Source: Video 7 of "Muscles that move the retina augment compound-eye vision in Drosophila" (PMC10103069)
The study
The authors ask whether Drosophila melanogaster can shift the retina beneath the fixed lenses of each compound eye, and what such shifts might do for vision. Retinal position is read out from the deep pseudopupil, an enlarged virtual image of the photoreceptor tips, seen through an air lens with near-infrared light (780 or 850 nm) that flies cannot see.

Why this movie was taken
It belongs to tests with gratings on a panoramic LED display, here with motion presented to one side only. The fly is pin-tethered with its head glued to the thorax, and is not flying. Genotype is not stated. Top left and top right: close-ups of the bright pseudopupil with a coloured dot marking its tracked position (blue, right eye; orange, left eye; so the fly's right eye is on the viewer's left). Top centre: a strip that appears to show the visual stimulus, above a small view of both eyes. Bottom: position traces for each eye, labelled in the frames; scale bars about 5° and 1 s. The meaning of the vertical line is not stated; it may mark the current time. Playback is 4x speed; no clock is printed.

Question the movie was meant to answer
What, if anything, does each retina do when visual motion is presented to one side, and how do the two eyes compare?

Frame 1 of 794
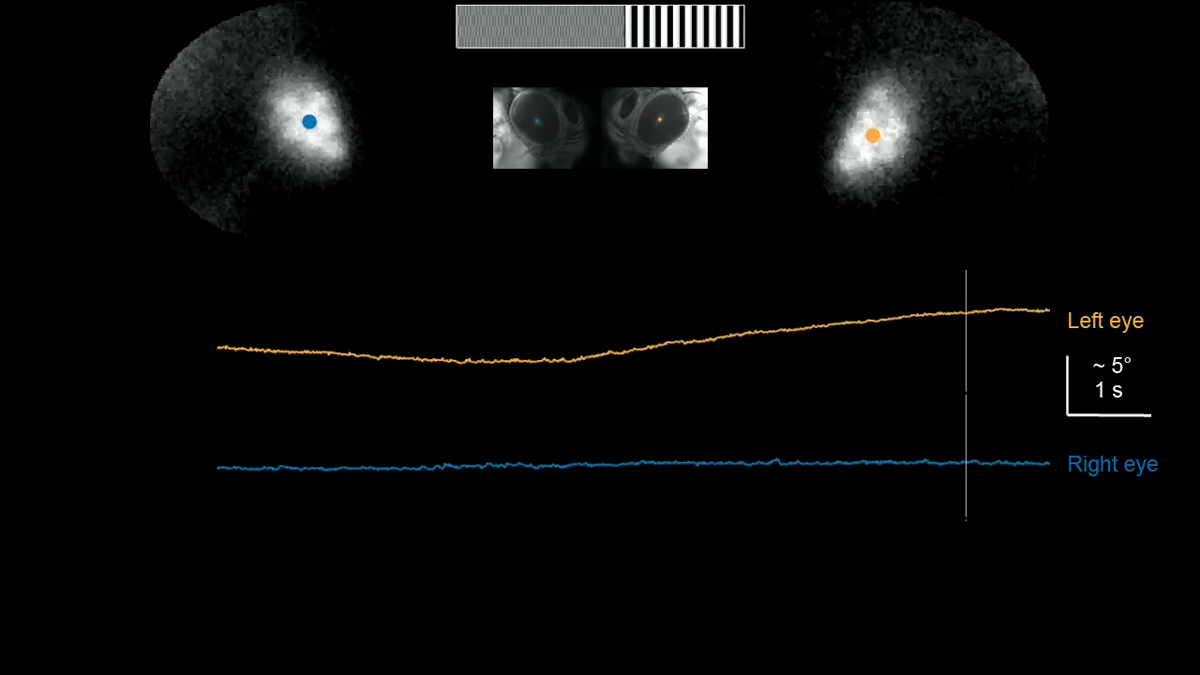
The fruit fly's compound eye has lenses fixed in the head cuticle, so moving an eye's gaze would require shifting the retina beneath them. Each lens focuses light onto the rhabdomeres, the light-sensing photoreceptor tips; sliding those tips one way swings their lines of sight the other way. Anatomical work describes small muscles attached to each retina that could do this. The bright deep pseudopupil combines images of tips from neighbouring ommatidia, so its displacement reports retinal movement, provided the glued head stays still.

The experiment asks whether motion detectors in the optic lobes drive these muscles, and whether motion on one side commands one retina or both. Coarse stripes occupy the left-eye side of the display, while the other side is nearly featureless; one frame cannot show their direction of motion.

The plotted record already differs between the eyes. The left retina drifts slightly one way, then shifts smoothly by roughly 4° the other way over about 5 s, while the right changes by around half a degree. If the vertical line marks the present, the left retina is nearing the end of this slow shift. That resembles optokinetic tracking confined to the stimulated side, but spontaneous drift remains possible until stimulus and response can be compared over time.

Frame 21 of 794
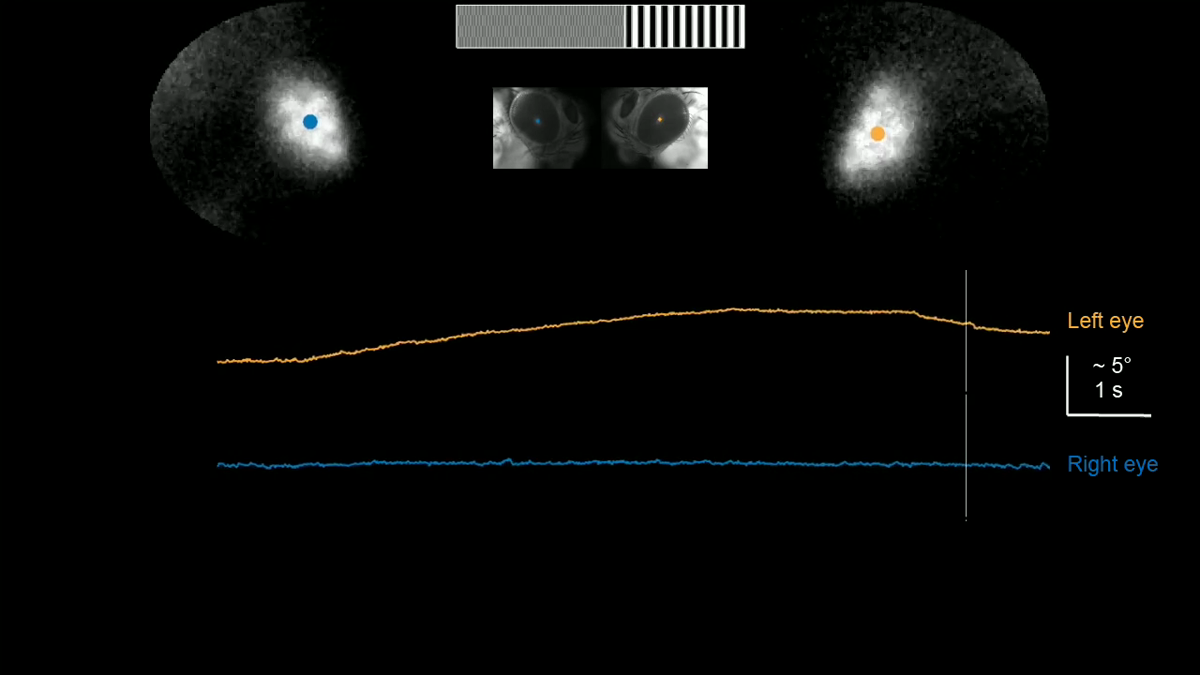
The left retina's movement now follows the stimulus, which weakens the case for spontaneous drift. Its slow shift stops about when the display turns uniform grey, and the retina then holds its offset for roughly 2 s. It has no strong pull back to rest on this timescale, so sustained muscle tone, or slow passive mechanics, probably holds it.

When the stripes return, the left retina promptly reverses. Its pseudopupil moves away from the midline by about 1° in 0.6 s, faster than the previous shift of about 4° over 5 s. The reversal begins at the vertical line as the stripes reappear, so the line does mark the present, with about 1 s of later data beyond it. The stripes have reversed too: they now drift from the side toward the front, where just before the grey they drifted backward. Because gaze swings opposite to the tips, the left eye's gaze should be turning with the stripes, which is what optokinetic tracking predicts.

The right retina stays within about half a degree. Its side of the display changes only from grey to a static, fine texture, perhaps too fine for its ommatidia to resolve, so any drive crossing from the left eye appears weak.

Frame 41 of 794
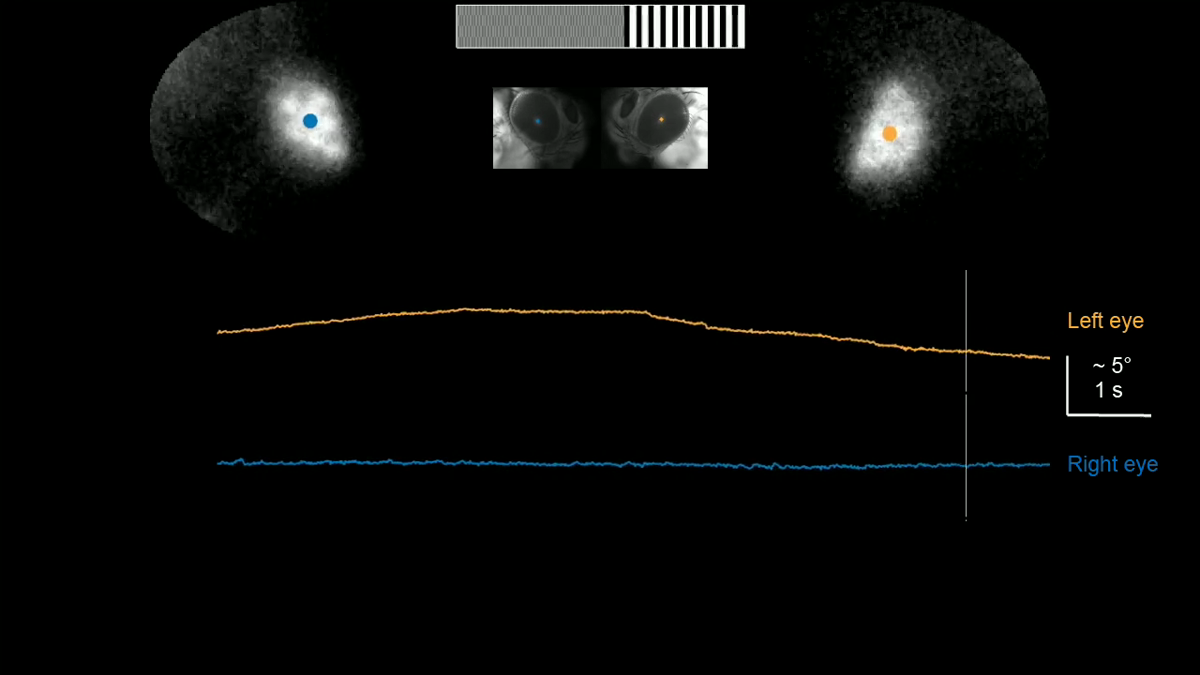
The left retina keeps travelling in the reversed direction for as long as the stripes keep shifting, undoing about three-quarters of its earlier excursion. Over roughly 3.3 s its pseudopupil moves about 2.4° further from the midline. Because lines of sight swing opposite to the tips, the left eye's gaze should be turning toward the front. The stripes drift steadily the same way, from the side toward the front, at about one stripe period per second, so the retina is turning gaze with the motion, as in optokinetic tracking.

The retina's speed is uneven although the stripes' is not: a brisk start, about 1 s at only about 0.4°/s, then renewed drift, with no large fast reset. The average since reversal, about 0.9°/s, matches the first shift, so the earlier "faster" applies only to the opening second. The muscles probably integrate a sustained motion signal, with their drive waxing and waning.

The right retina stays within about half a degree, so this longer movement still recruits no clear partner response.

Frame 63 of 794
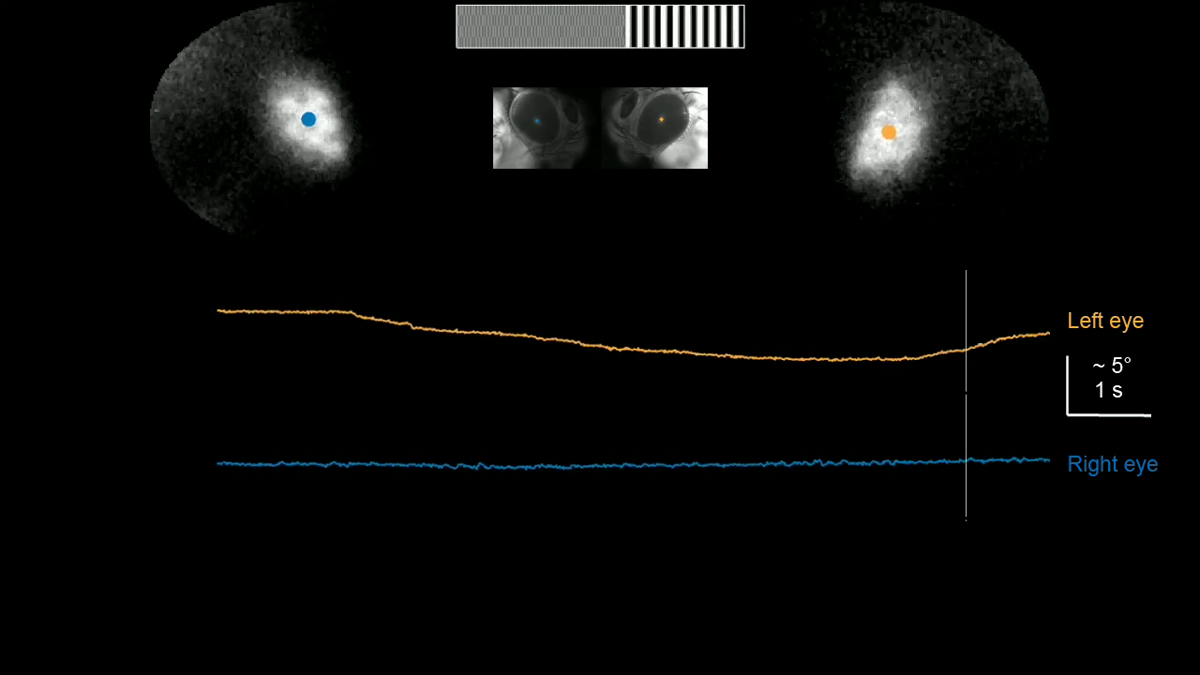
The left retina now completes a full cycle: it stops moving as the stripes vanish, holds its position through the uniform grey, then reverses when stripes return. Its outward travel ended after about 4° in 5 s, roughly cancelling the first shift. It then held still for nearly 2 s, so it has now held at two positions about 4° apart, with no visible recoil from either. Passive spring-back therefore cannot easily explain the reversals; the muscles probably act on velocity commands from motion detectors, with tone or slow mechanics storing position during the grey.

The new shift carries the pseudopupil back toward the midline, so the left eye's gaze should swing away from the front. It covers about 2° in 1.6 s, roughly 1.3°/s, faster than either earlier average; motor drive may vary between presentations.

The right retina creeps by about half a degree, but across the grey as well, without a clear turn at the stripes' return, so slow drift explains it better than crossed drive.

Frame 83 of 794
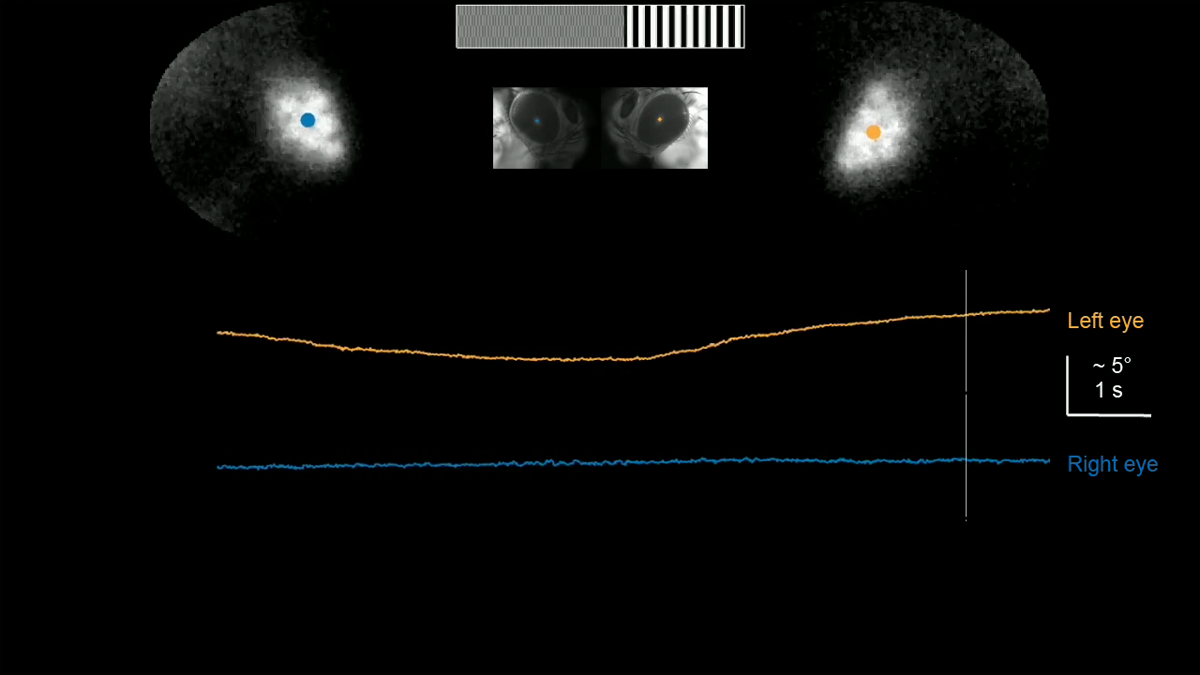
The left retina is still following the returned stripes, but it loses speed as it goes. Over about 3.2 s its pseudopupil moves another 3° toward the midline, so the left eye's gaze should keep swinging away from the front. The movement is front-loaded: about 1.4°/s in the first 1.6 s after reversal, then only about 0.35°/s in the last 1.5–2 s plotted. The average, near 0.9°/s, is close to the earlier shifts, so the faster rate I noted described the opening phase, not clearly a stronger response.

The outward shift slowed in the same way. The retina is now back near its previous inward position, so the two directions nearly balance. Adapting motion signals could explain the slowing, as known in other fly motion-sensitive neurons; so could muscles nearing a limit set by tissue resistance. The movie cannot separate these.

The right retina stays nearly flat throughout, which supports slow drift for its earlier creep and weakens crossed drive further.

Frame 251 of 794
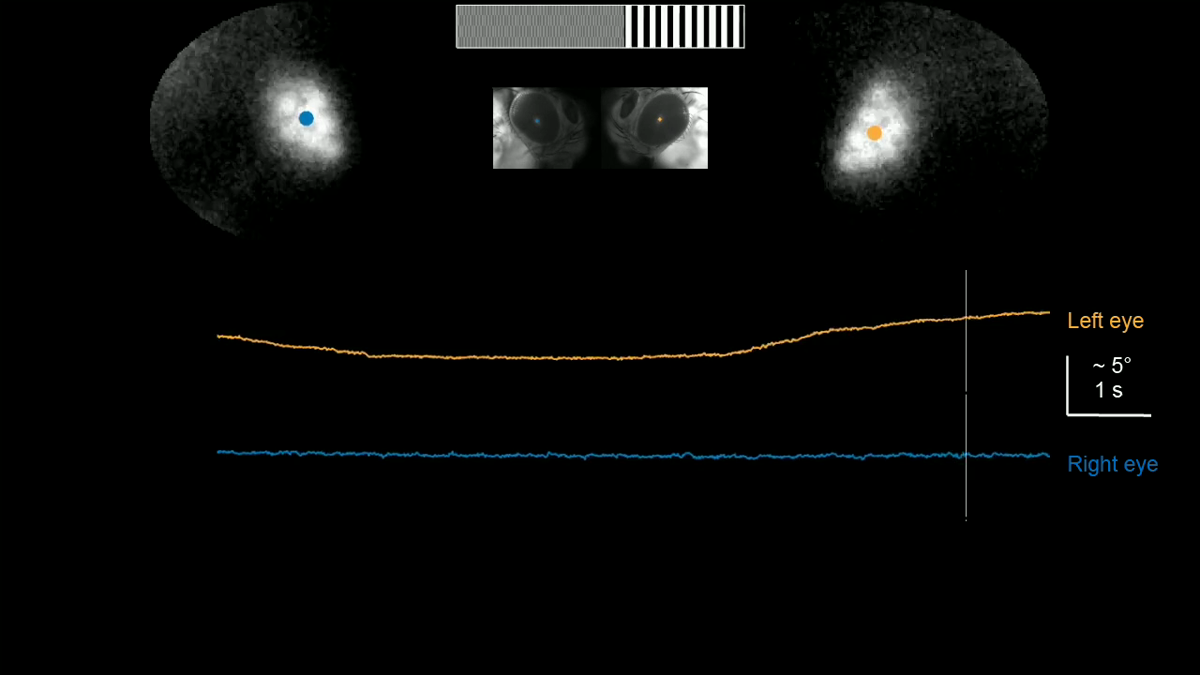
The left retina keeps following one-sided motion about two stimulus cycles later, but its shifts have varied, from about 2.6° to 4.4°, with no steady fading. One inward shift ended about 1.4° short of the previous inward position, and the next outward shift was the smallest. The latest inward shift has recovered to nearly 4° and is again front-loaded: about 1.7°/s in its first second, then roughly 0.65°/s. The visuomotor pathway has therefore not simply habituated.

The new feature is an early stop. In the preceding outward phase the retina moved about 2.5° in 3 s, then nearly stopped for about 2 s although the stripes kept drifting toward the front at an unchanged speed. Stopping therefore need not coincide with the end of motion, as I implied earlier. The retina had gone about 0.7° further outward one cycle before, so a hard mechanical limit is unlikely; motion-driven muscle command probably waned.

Position holding is imperfect too: during the following grey the retina slipped inward, back toward mid-range, by about 0.3°, perhaps as muscle tone relaxed.

The right retina creeps outward by about 0.7° and partly back, through stripes and grey alike, and changes by no more than about 0.3° in any one presentation. Crossed drive again looks weak or absent.

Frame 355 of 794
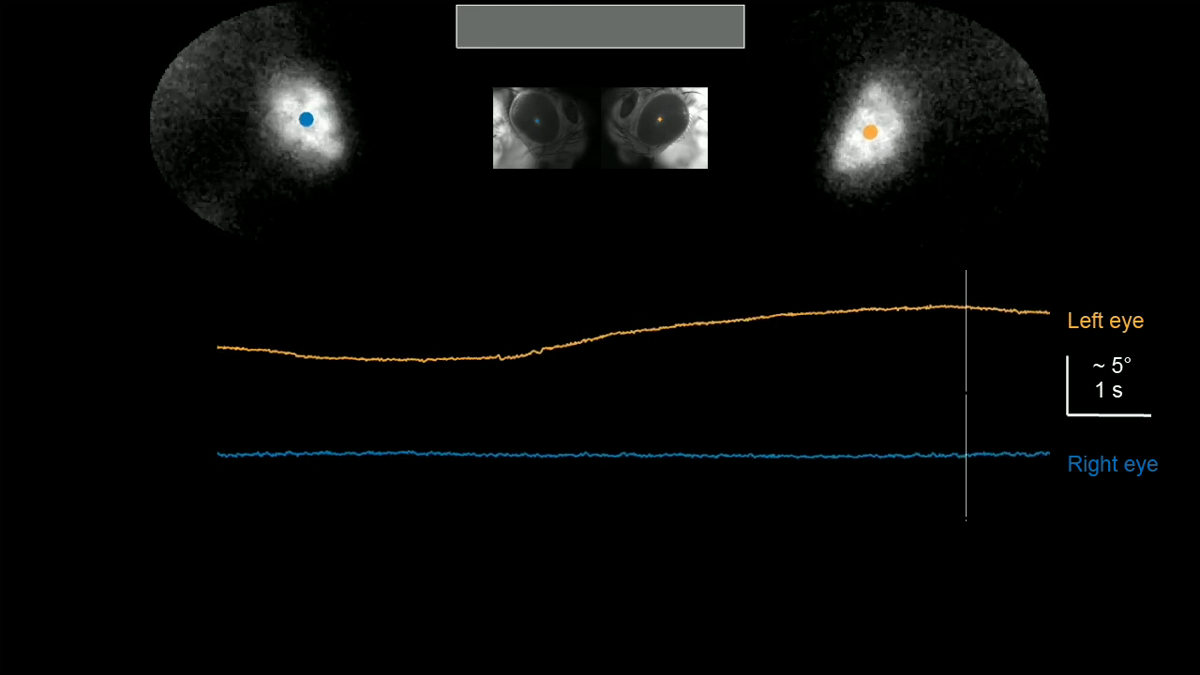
The left retina runs through one more full cycle, about 15 s by the traces, and retraces nearly the same path. It swings out by about 4.3° over nearly 5 s, holds, then returns inward by about 4.5° over 5 s, with both endpoints within a few tenths of a degree of the previous ones. This outward movement lasts longer than the previous one, so the early stop I described is not a fixed part of the response.

The time course varies more in the outward direction. The inward shift again starts at about 1.7°/s and fades to about 0.4°/s. This outward shift starts more gently, near 0.9°/s, and speeds up briefly after about 1 s, whereas the first outward shifts began as briskly as the inward ones. The stripes drift at the same speed in both directions, so changing motor drive is a better explanation than the stimulus, and separate muscles for each direction need not be invoked.

During grey, the inward position leaks outward by about 0.3–0.5° in both holds, while the outward position slips back by a smaller amount. Position storage is therefore slightly leaky, perhaps through fading muscle tone. The right retina remains within half a degree.

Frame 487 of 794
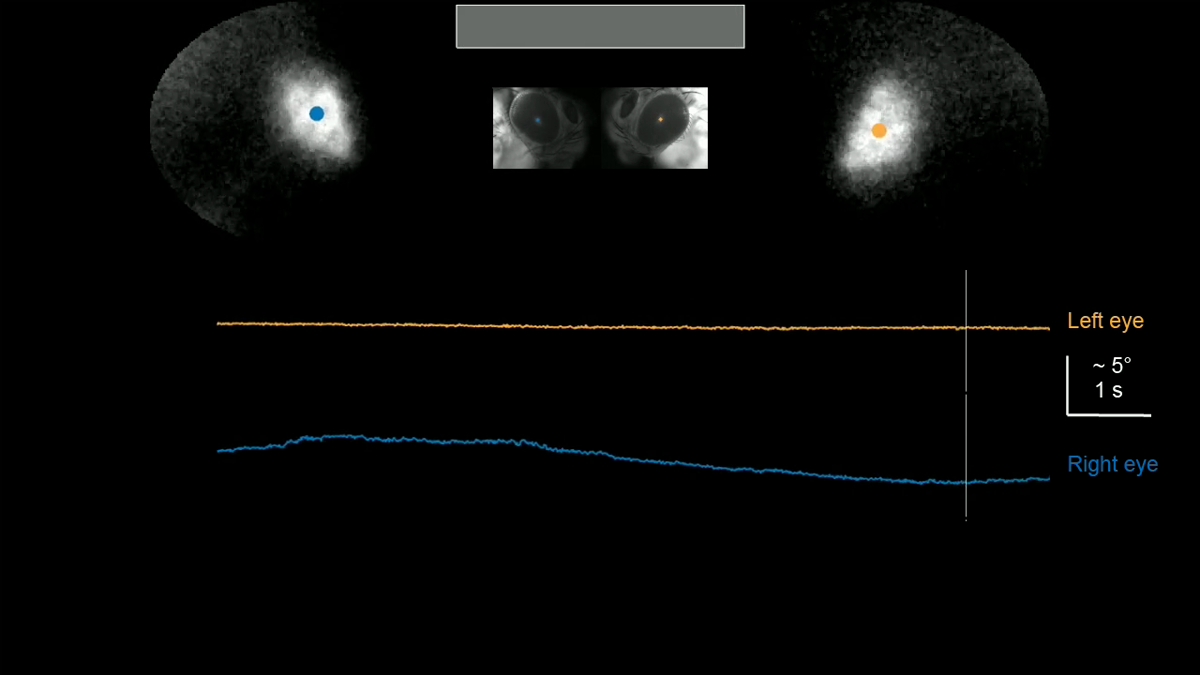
The two retinas swap roles when the stripes move to the right-eye side: now the right retina shifts back and forth and the left does not. The right retina was therefore never immobile; it lacked drive. Its pseudopupil moves about 3° toward the midline, holds through grey, moves about 4–4.5° outward, holds, then returns inward by about 3.5° over 5 s. Each retina probably follows mainly its own eye's motion signals, so crossed drive looks weak in both directions.

The right eye mirrors the left: its first inward shift starts briskly and then slows, which argues for a shared control design rather than a quirk of one side.

Meanwhile, the left pseudopupil creeps outward from its last inward position by nearly 2° over roughly 20 s, slowing as it nears the middle of its former range and ignoring the right eye's reversals. Tissue elasticity or fading muscle tone could cause this slow recentring, so the position holding I described is only temporary.

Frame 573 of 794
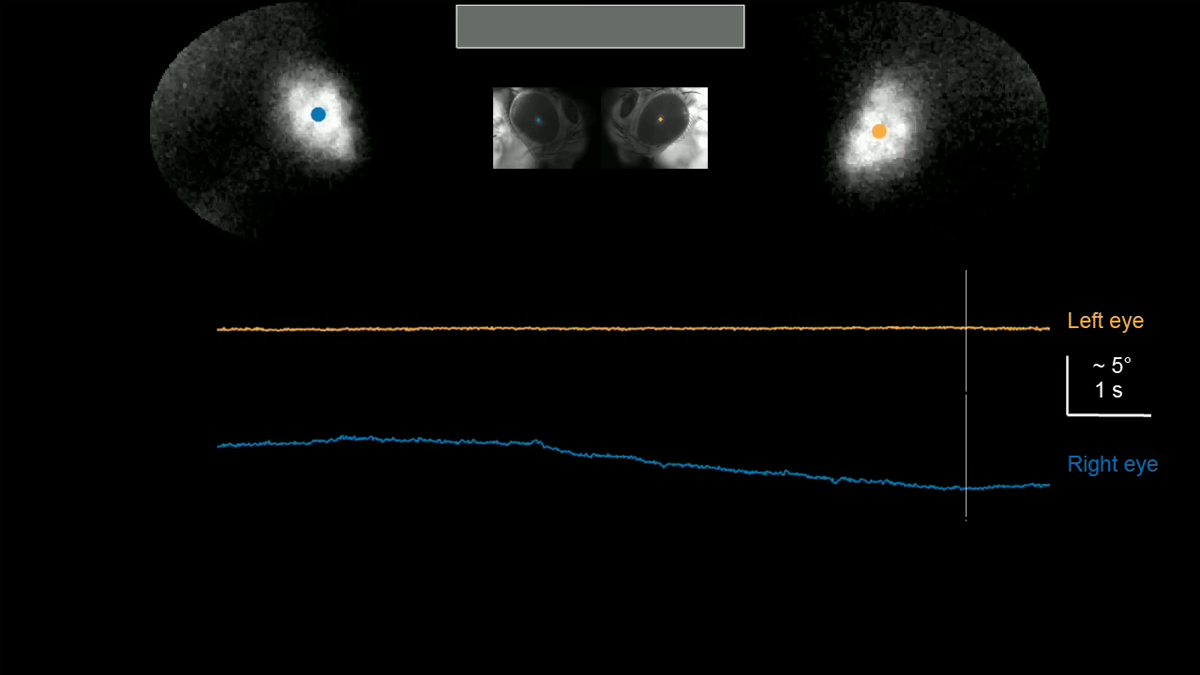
The right retina repeats its tracking for one more cycle, about 14 s by the traces, while the left has settled. The right pseudopupil moves outward by about 3.4° over 5 s as its stripes drift toward the front, holds with a small leak through grey, then returns inward by about 3.9° as they drift back, ending about half a degree beyond its previous inward position. One-sided drive is therefore about as repeatable here as it was for the left eye.

Both directions start fast and then slow: outward from about 1.1 to 0.4°/s, inward from about 2°/s in the first half-second to 0.6°/s. The stripes keep a steady speed, so the slowing arises in the fly, in its motion signals, its muscle drive or the resistance of the tissue.

The left retina's slow drift has flattened out, and it stays within a few tenths of a degree, as expected if it has come close to a resting position. During grey, the right retina leaks about 0.3–0.5° back toward mid-range from either extreme, which fits a weak centring pull, probably tissue elasticity or fading muscle tone.

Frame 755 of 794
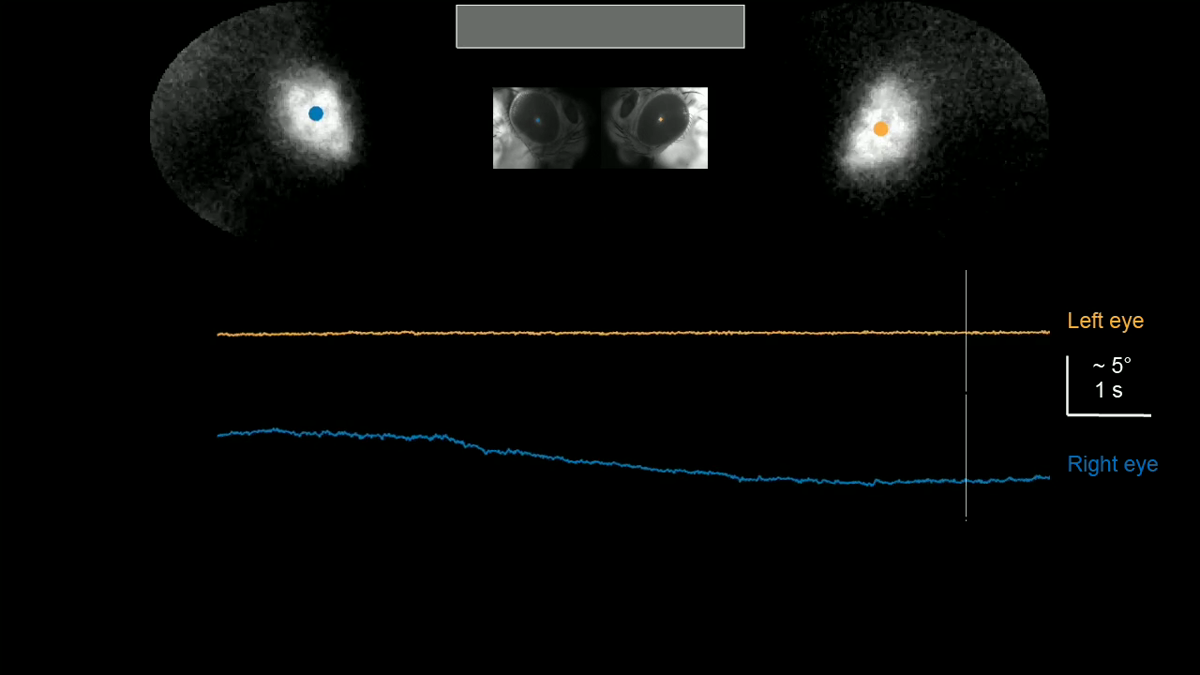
The right retina is still tracking motion on its own side about 30 s, or two stimulus cycles, later, with no fading. In the latest cycle its pseudopupil moves outward by about 4° over 5 s, then back inward by 3.8–3.9°, close to the previous inward shift.

The inward phase ends a little differently this time. It covers about 1.4° in its first second, most of it in the first half-second, then runs at about 0.8°/s. After about 3.5 s the retina pauses for about half a second while the stripes keep drifting at an unchanged speed, then creeps another 0.3° until they vanish. This is a milder form of the early stop I described in the left eye. Waning motion drive could explain it, but so could the muscles approaching a limit, since the pause lies near the usual inward extreme.

The left retina ignores these reversals, so crossed drive again looks weak. Both eyes now sit about 0.3–0.5° further outward, so the left's drift had not fully ended. Opposite directions on screen make a simple sideways head shift unlikely; resting muscle tone may be changing slowly.

